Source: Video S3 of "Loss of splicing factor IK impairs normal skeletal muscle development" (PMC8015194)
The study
The authors remove or reduce the splicing factor IK in zebrafish embryos, by CRISPR/Cas9 knock-out or by morpholino (MO) knockdown, and in cultured mouse C2C12 myoblasts, to learn what IK does during development.

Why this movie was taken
It looks at the heart after ik knockdown, alongside the authors' films of knock-out hearts. Living Tg(kdrl:GFP) zebrafish embryos are shown at 48 h post-fertilization. Upper: control, labelled "ctrl MO" in the frames but called wild type in the caption. Lower: embryo injected with ik MO (methods: 4 ng at the one-cell stage). Green is GFP; the caption says cardiomyocytes express it "in a vascular-specific manner", but kdrl reporters usually mark the endothelial lining of vessels and heart, so which heart cells are green is uncertain. White arrows mark the position of the heart. Scale bar 100 µm. Frame interval, playback speed and total duration are not given, and no clock is printed. It is not stated whether both embryos were filmed together.

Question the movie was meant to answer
How do the structure and beating of the heart compare between control and ik MO embryos at this stage?

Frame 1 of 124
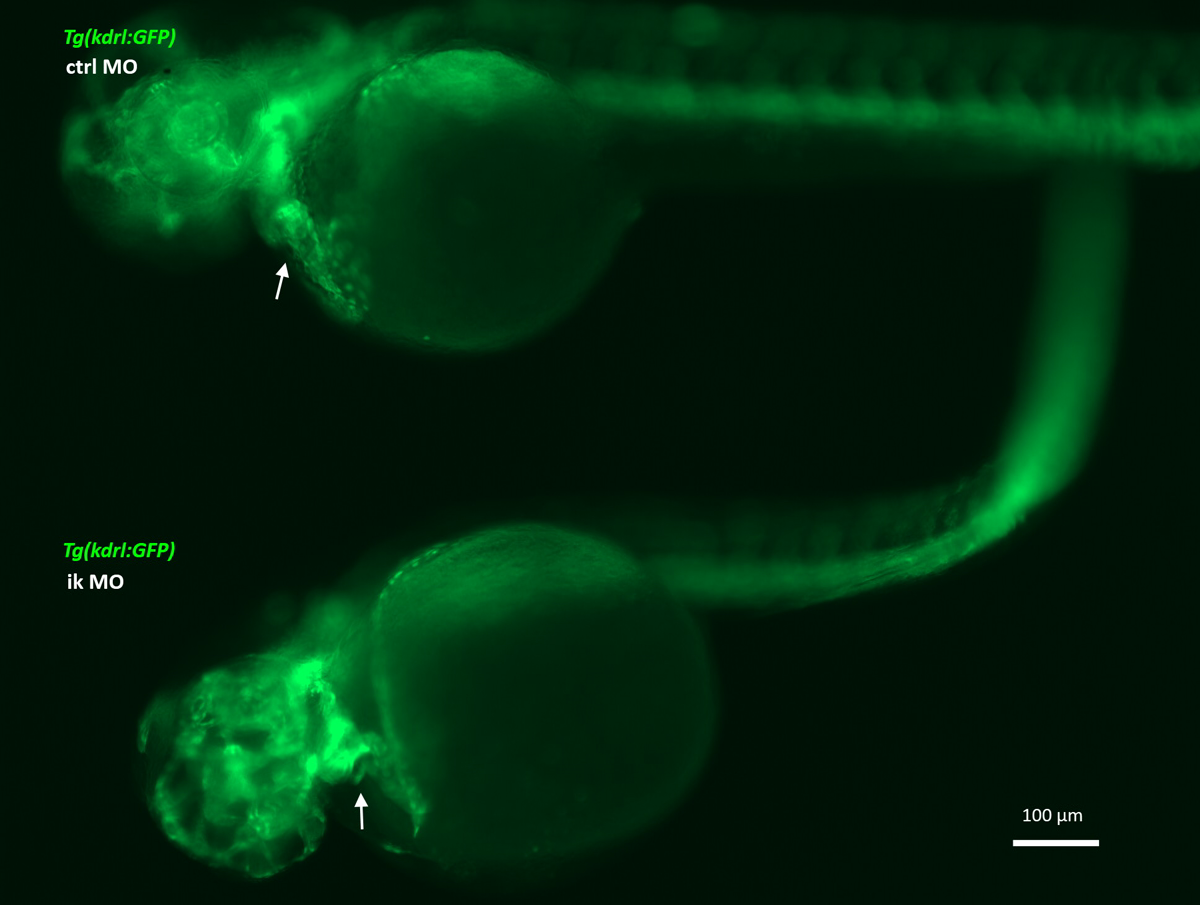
By 48 h, a zebrafish heart is normally a looped, two-chambered pump: blood crossing the yolk enters the atrium, passes the atrioventricular canal into the ventricle, and leaves through the outflow tract to the pharyngeal arch arteries. A contractile myocardium encloses an endocardial lining, and kdrl:GFP most likely reports that lining and the vessels, so the heart muscle itself would be seen only through the lining it moves. The experiment asks whether the heart can take shape and beat when the splicing factor IK is reduced, which could impair maturation of many transcripts.

In the control, the GFP-positive heart lies as a broad, speckled sac between the head and the anterior yolk, consistent with open chambers lined by many cells. In the ik morphant, the labelled heart tissue is narrow and drawn out, running from the bright vessels behind the head to a tapered end near the yolk. The dark gap around it suggests a fluid-swollen pericardium, which can stretch a poorly looped heart. Labelled vessels are present in the morphant head, so endothelium has formed, but its body bends sharply, so the defect is not confined to the heart. Cardiac phase also alters chamber width, and one frame cannot show beating.

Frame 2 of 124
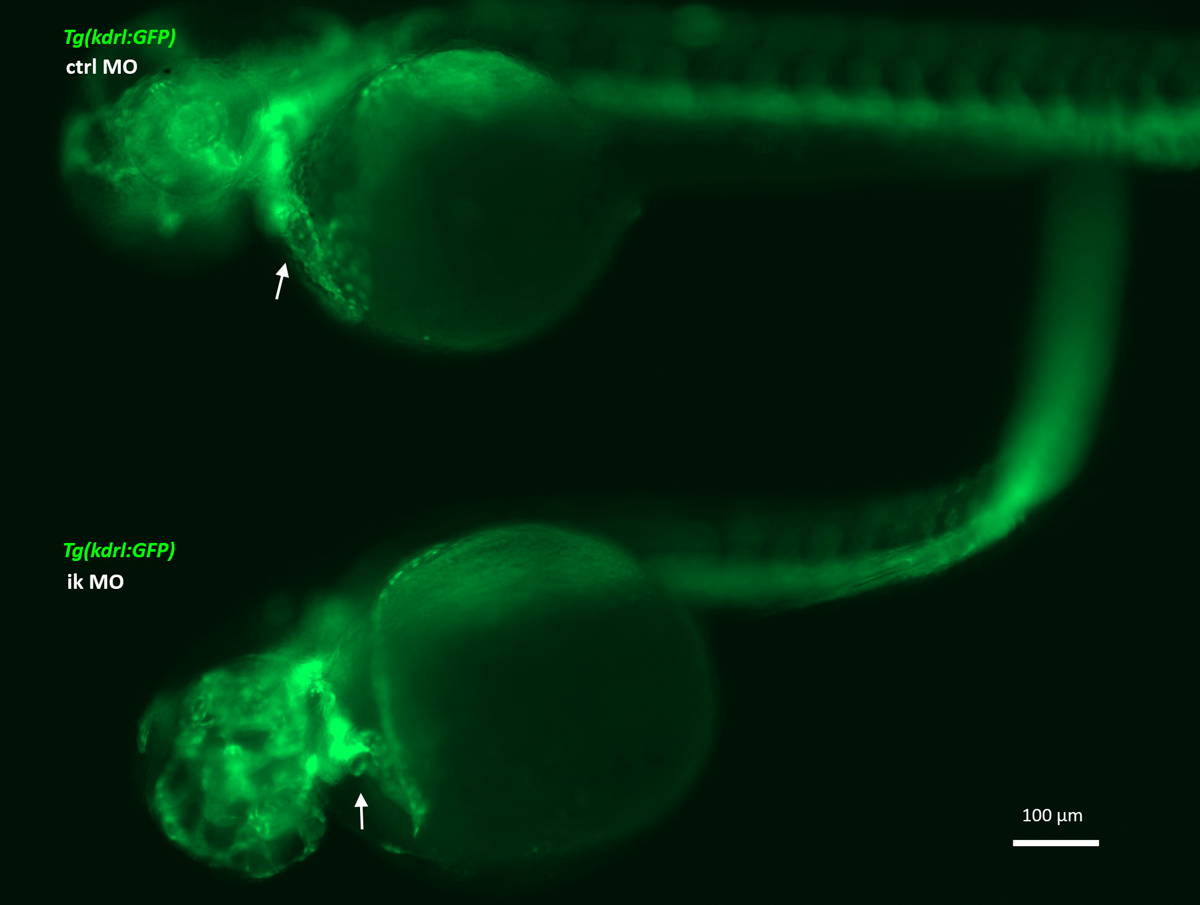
The control heart is beating: its head-side chamber, probably the ventricle, contracts between these two frames while the part nearer the yolk, probably the atrium and atrioventricular canal, is open. The ventricle's blurred outer margin, which bulged into the pericardial space, draws in by about 5 µm, and its bright kdrl:GFP-positive lining moves toward the arch vessels. Behind it a dark lumen appears between two thin lines of labelled cells, as expected if the atrium refills while the ventricle ejects. The yolk end of the heart stays put. A tilt through focus could add to the change.

In the ik morphant, the lining beside the head vessels also draws in, its lower margin retreating by about 5 µm, while small labelled cells facing the yolk stay spread around an open space and the tapered tip stays put. Contraction of a head-side chamber is therefore likely, though passive movement is not excluded, and one interval gives no rate.

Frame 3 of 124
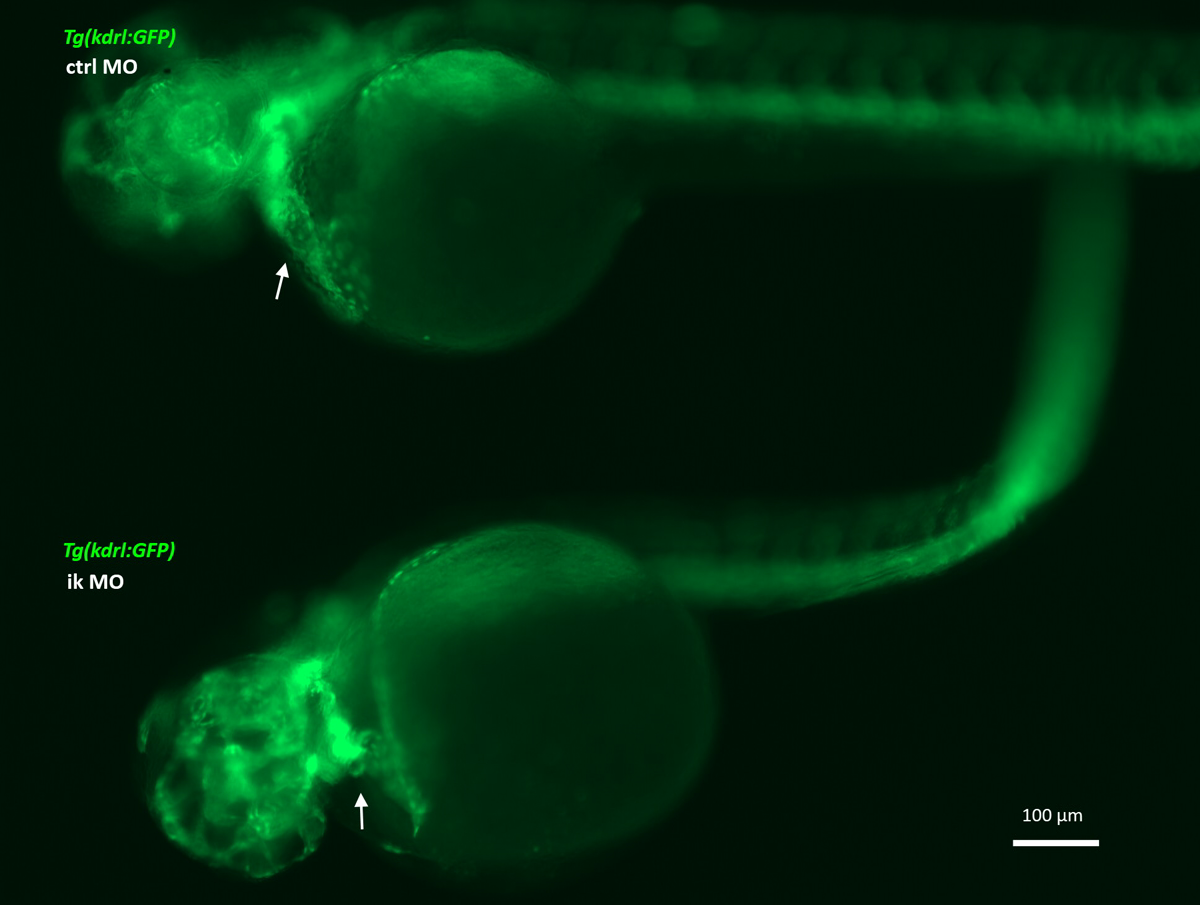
The control ventricle reaches the end of its contraction and the atrium probably begins the next beat. The ventricle's outer margin draws in by roughly another 5 µm, so this is its smallest outline so far, and its kdrl:GFP-positive lining is pressed close to the arch vessels. On the yolk side, speckled cells now cross the lumen that had opened, and the lining just beyond it starts to gather into a brighter, narrower band while its far end stays anchored. In a normal heart the atrium fires first and pushes blood into the relaxing ventricle, and this order fits. A wall coming into focus could add to the effect.

In the ik morphant, the lining beside the head vessels stays drawn into a compact shape with a small rounded outline below it, and the ring of small cells toward the yolk begins to dim. Its tapered tip barely moves. The tissue holds this contracted-looking shape for two frames, which makes a beat more likely than drift, though passive movement remains possible.

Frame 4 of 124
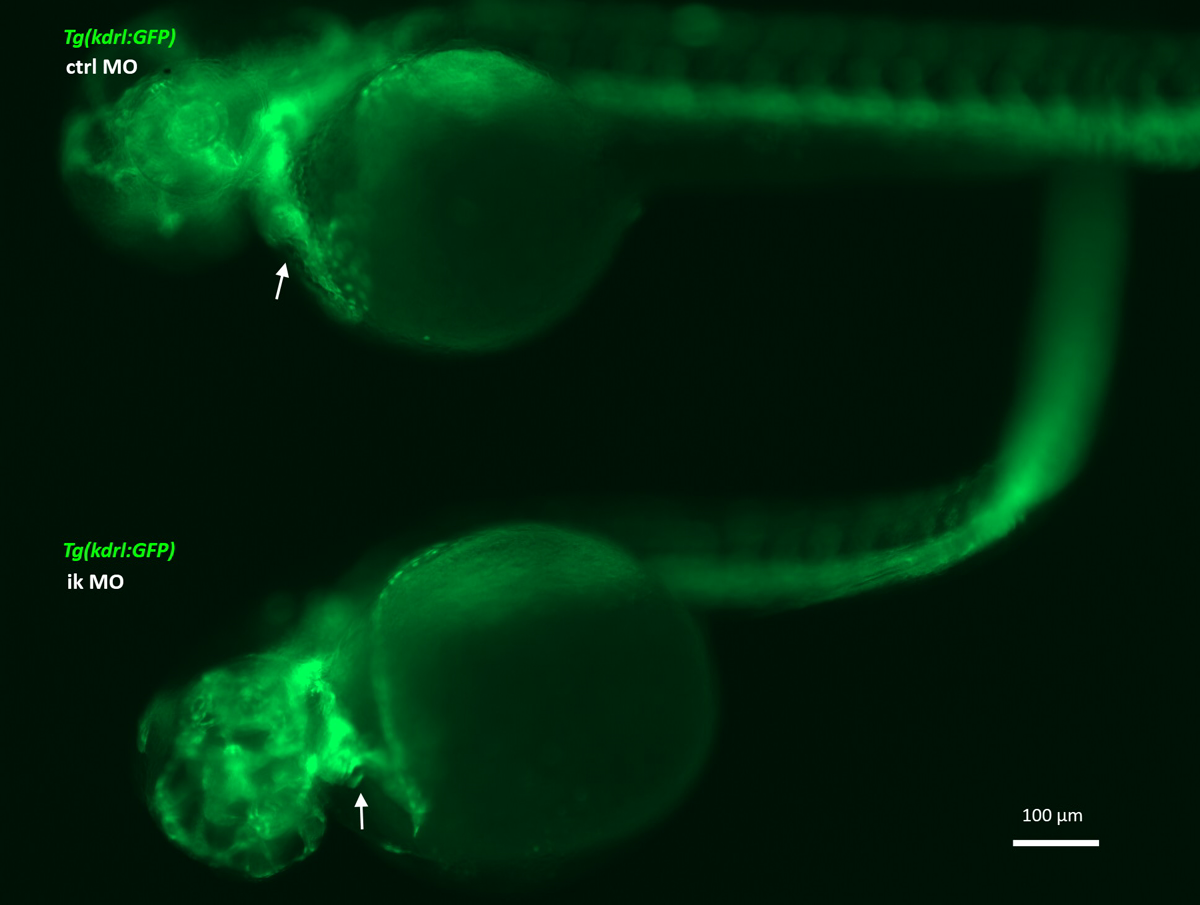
The control atrium has probably contracted and filled the ventricle. The yolk-side kdrl:GFP-positive lining, which still enclosed a lumen one frame earlier, has closed into a narrow bright band, and the ventricle beside it has swelled into a rounded mass whose outer margin moves out by about 8 µm into the pericardial space. The bright clump is thus seen when the chamber is full, as in the first frame, and the yolk-side end stays anchored. The return suggests a cycle of between three and four frames, although sampling is sparse.

The ik morphant goes through a similar step. The open ring of small cells facing the yolk collapses into a smooth bridge to the yolk-side strand, and the lining beside the head vessels swells, its lower margin moving out by about 7 µm. A yolk-side part that closes as a head-side part expands is what two parts of a beating heart would do, so active contraction is now more likely than passive drift. The tapered tip hardly moves, and blood flow cannot be judged.

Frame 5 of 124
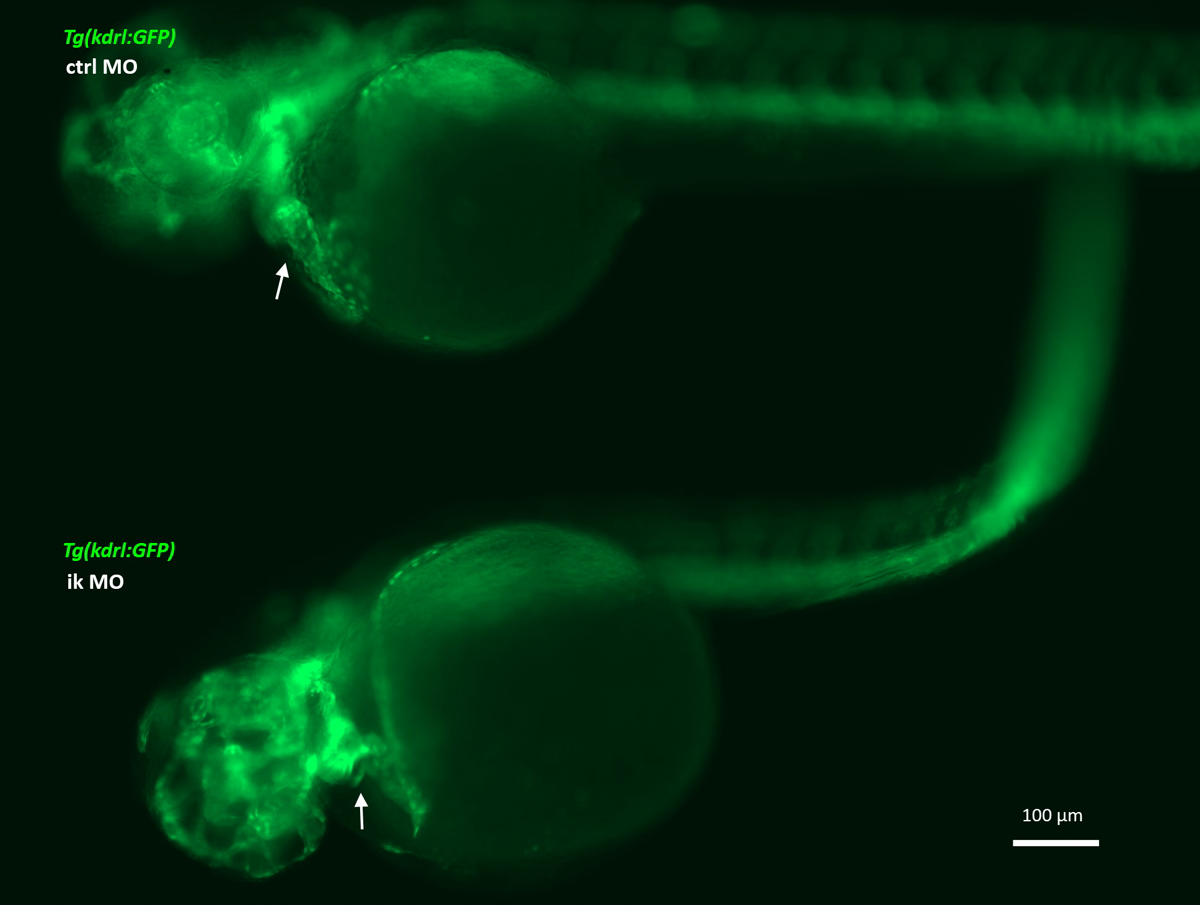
The control ventricle is full and about to eject, while the atrium refills. The ventricle's outer margin stays bulged out, and its kdrl:GFP-positive lining sharpens into a bright clump as the wall comes into focus. The narrow yolk-side band of one frame earlier separates again into two lines of cells, as expected if the atrium relaxes as the ventricle begins its turn. The heart is now just past the phase of the first frame, so one cycle takes slightly less than four frames.

In the ik morphant, the head-side lining is still swollen, and the bridge to the yolk-side strand kinks and becomes mottled as its ring of small cells reopens. The yolk-side part therefore relaxes while the head-side part is full, the same order as in the control. This favours a contraction passing from the yolk side toward the head, as in the peristaltic beat described for young zebrafish heart tubes [PMC3751826]. The tapered tip stays in place, and tugging by neighbouring tissue is now a weaker explanation.

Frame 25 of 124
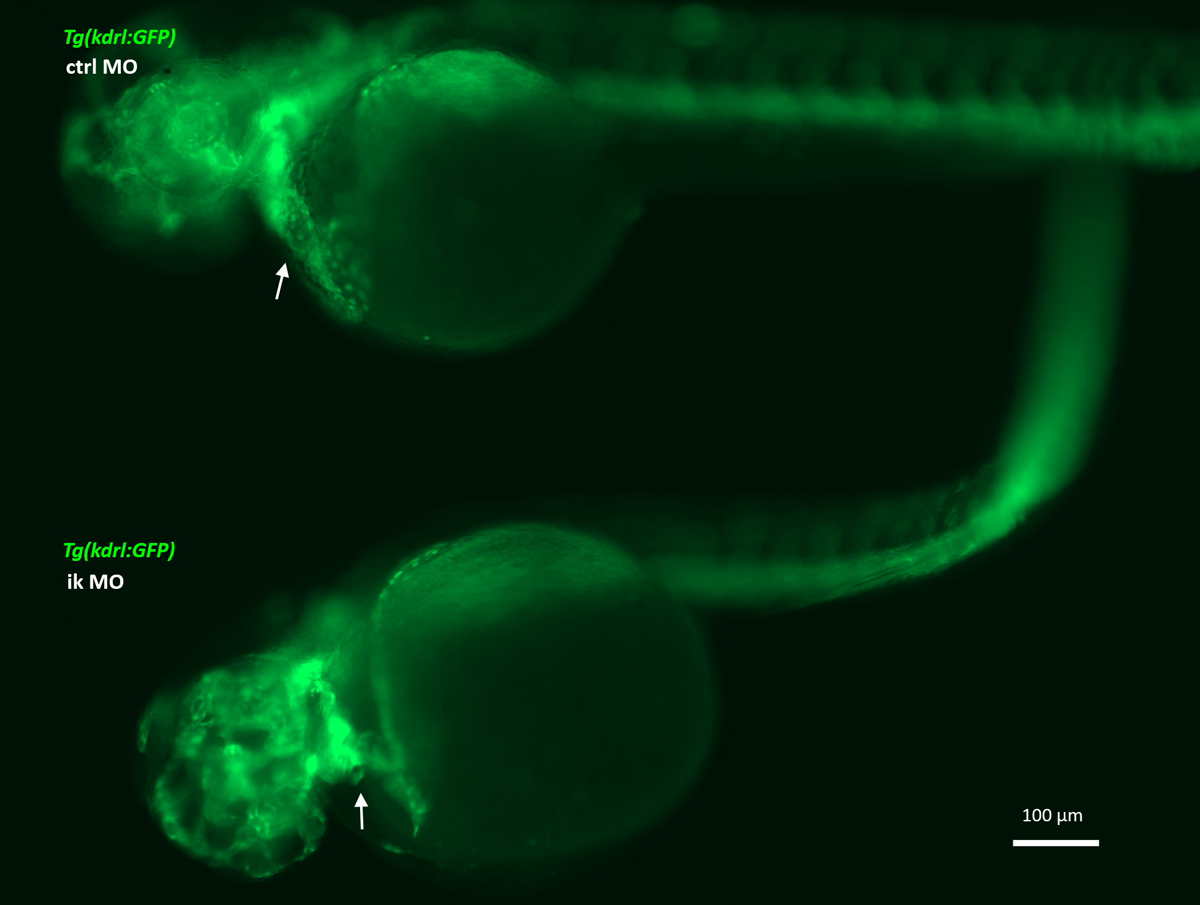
Both hearts are still beating several cycles later, and neither shows a lasting change in form, so the difference between them is a stable state and not a passing phase. The control ventricle, full in the earlier frame, is now near its smallest: its outer margin is drawn in, its kdrl:GFP-positive lining is pressed toward the arch vessels, and the speckled yolk-side lining is starting to gather into a bright band as the atrium contracts.

In the ik morphant, the ring of small cells has closed into a smooth bridge to the yolk-side strand, the shape that came before head-side swelling in the first beat. These shapes recur about every 4.3 frames around a fixed tapered tip, against about 3.7 in the control, so the morphant heart may beat more slowly, although few beats have passed. The yolk-side strand remains narrow and tapered. The head-side lining still swings through several micrometres, so weak contraction is not evident, and volume pumped per beat is not visible.

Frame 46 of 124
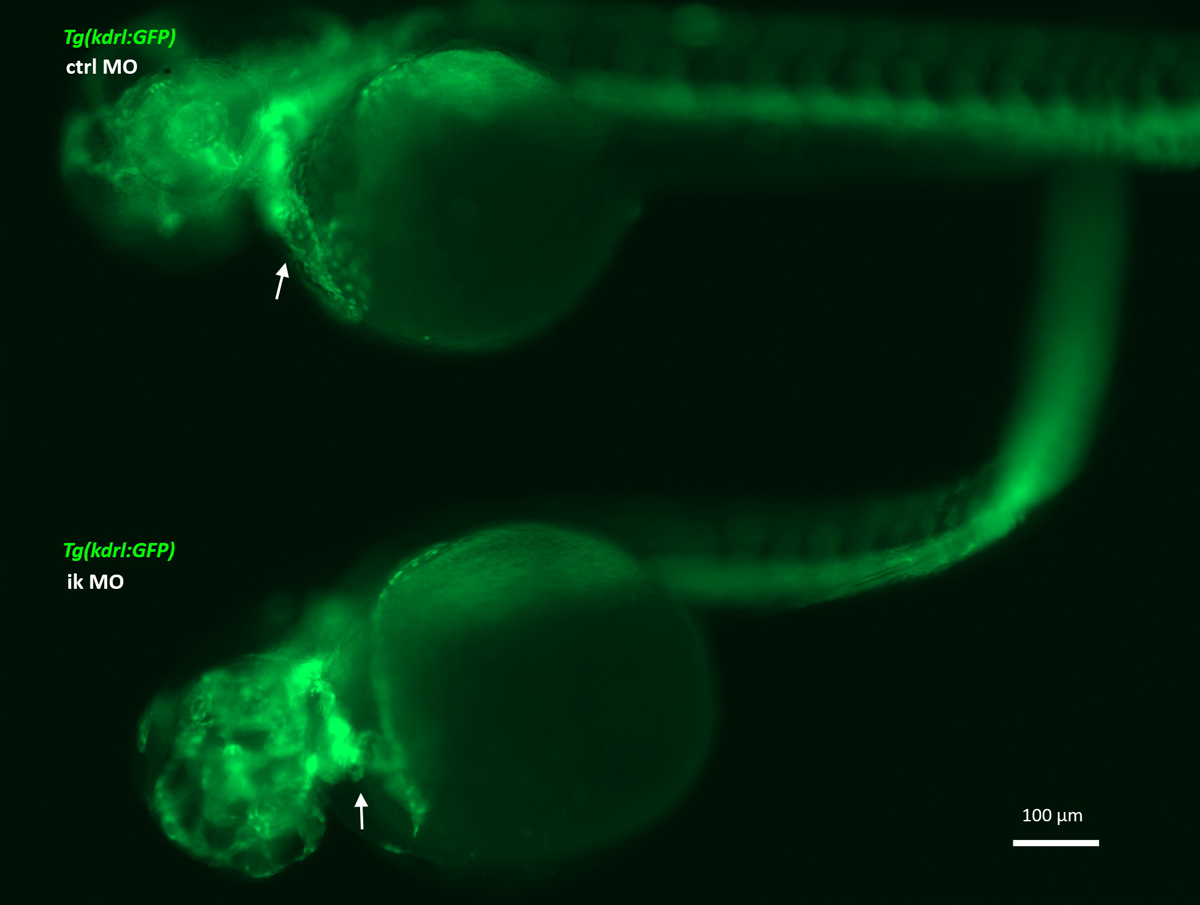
Both hearts keep beating without a lasting change. The control still works as a two-part pump: its ventricle is contracting here, with the outer margin drawn in and the kdrl:GFP-positive lining moved toward the arch vessels, while the yolk-side lining, just closing in the earlier frame, is open again around a dark lumen. The far end of the atrium is held against the yolk. The morphant heart is caught at almost the same phase as before, its ring of small cells collapsing into a bridge toward the strand. It has neither filled out nor stretched further, and its beat has not faded, so ik knockdown leaves rhythmic contraction in place.

Over these frames the control repeats about every 3.65 frames and the morphant about every 4.3. The morphant heart therefore appears to beat some 15% more slowly, provided that the sparse sampling does not disguise the true rates and that the two embryos were filmed together. Slower pacemaking or conduction would be a guess, since neither is measured here.

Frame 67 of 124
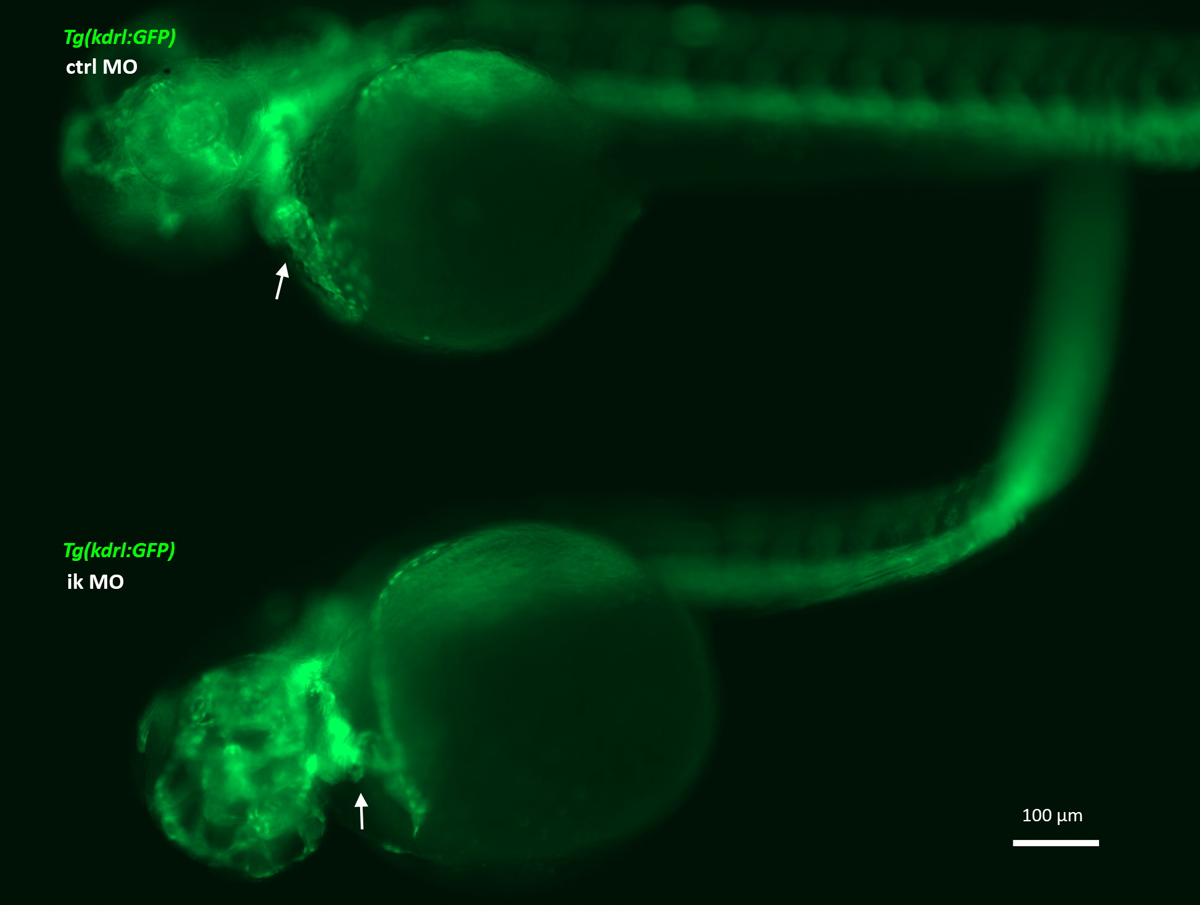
Neither heart has changed its form or way of working, so both keep up a steady beat. The control ventricle, contracting in the earlier frame, is now full: its outer margin bulges out again by about 7 µm and its kdrl:GFP-positive lining is a rounded, bright mass beside the reopened yolk-side lumen. The chamber still switches between full and emptied states with no sign of weakening.

In the ik morphant, the lining beside the head vessels has almost exactly the shape of the earlier frame, because a whole number of its slower cycles has nearly passed. Within a beat its yolk-side ring closes into the bridge, the head-side lining then swells, and the ring reopens as that lining draws in, while the head vessels and yolk edge stay still. This fixed order favours active, sequential contraction over passive tugging. The yolk-side strand remains narrow, so continued beating has not opened it. Knockdown seems to spare rhythm and sequence more than heart shape, but whether IK loss acts within heart muscle is not shown.

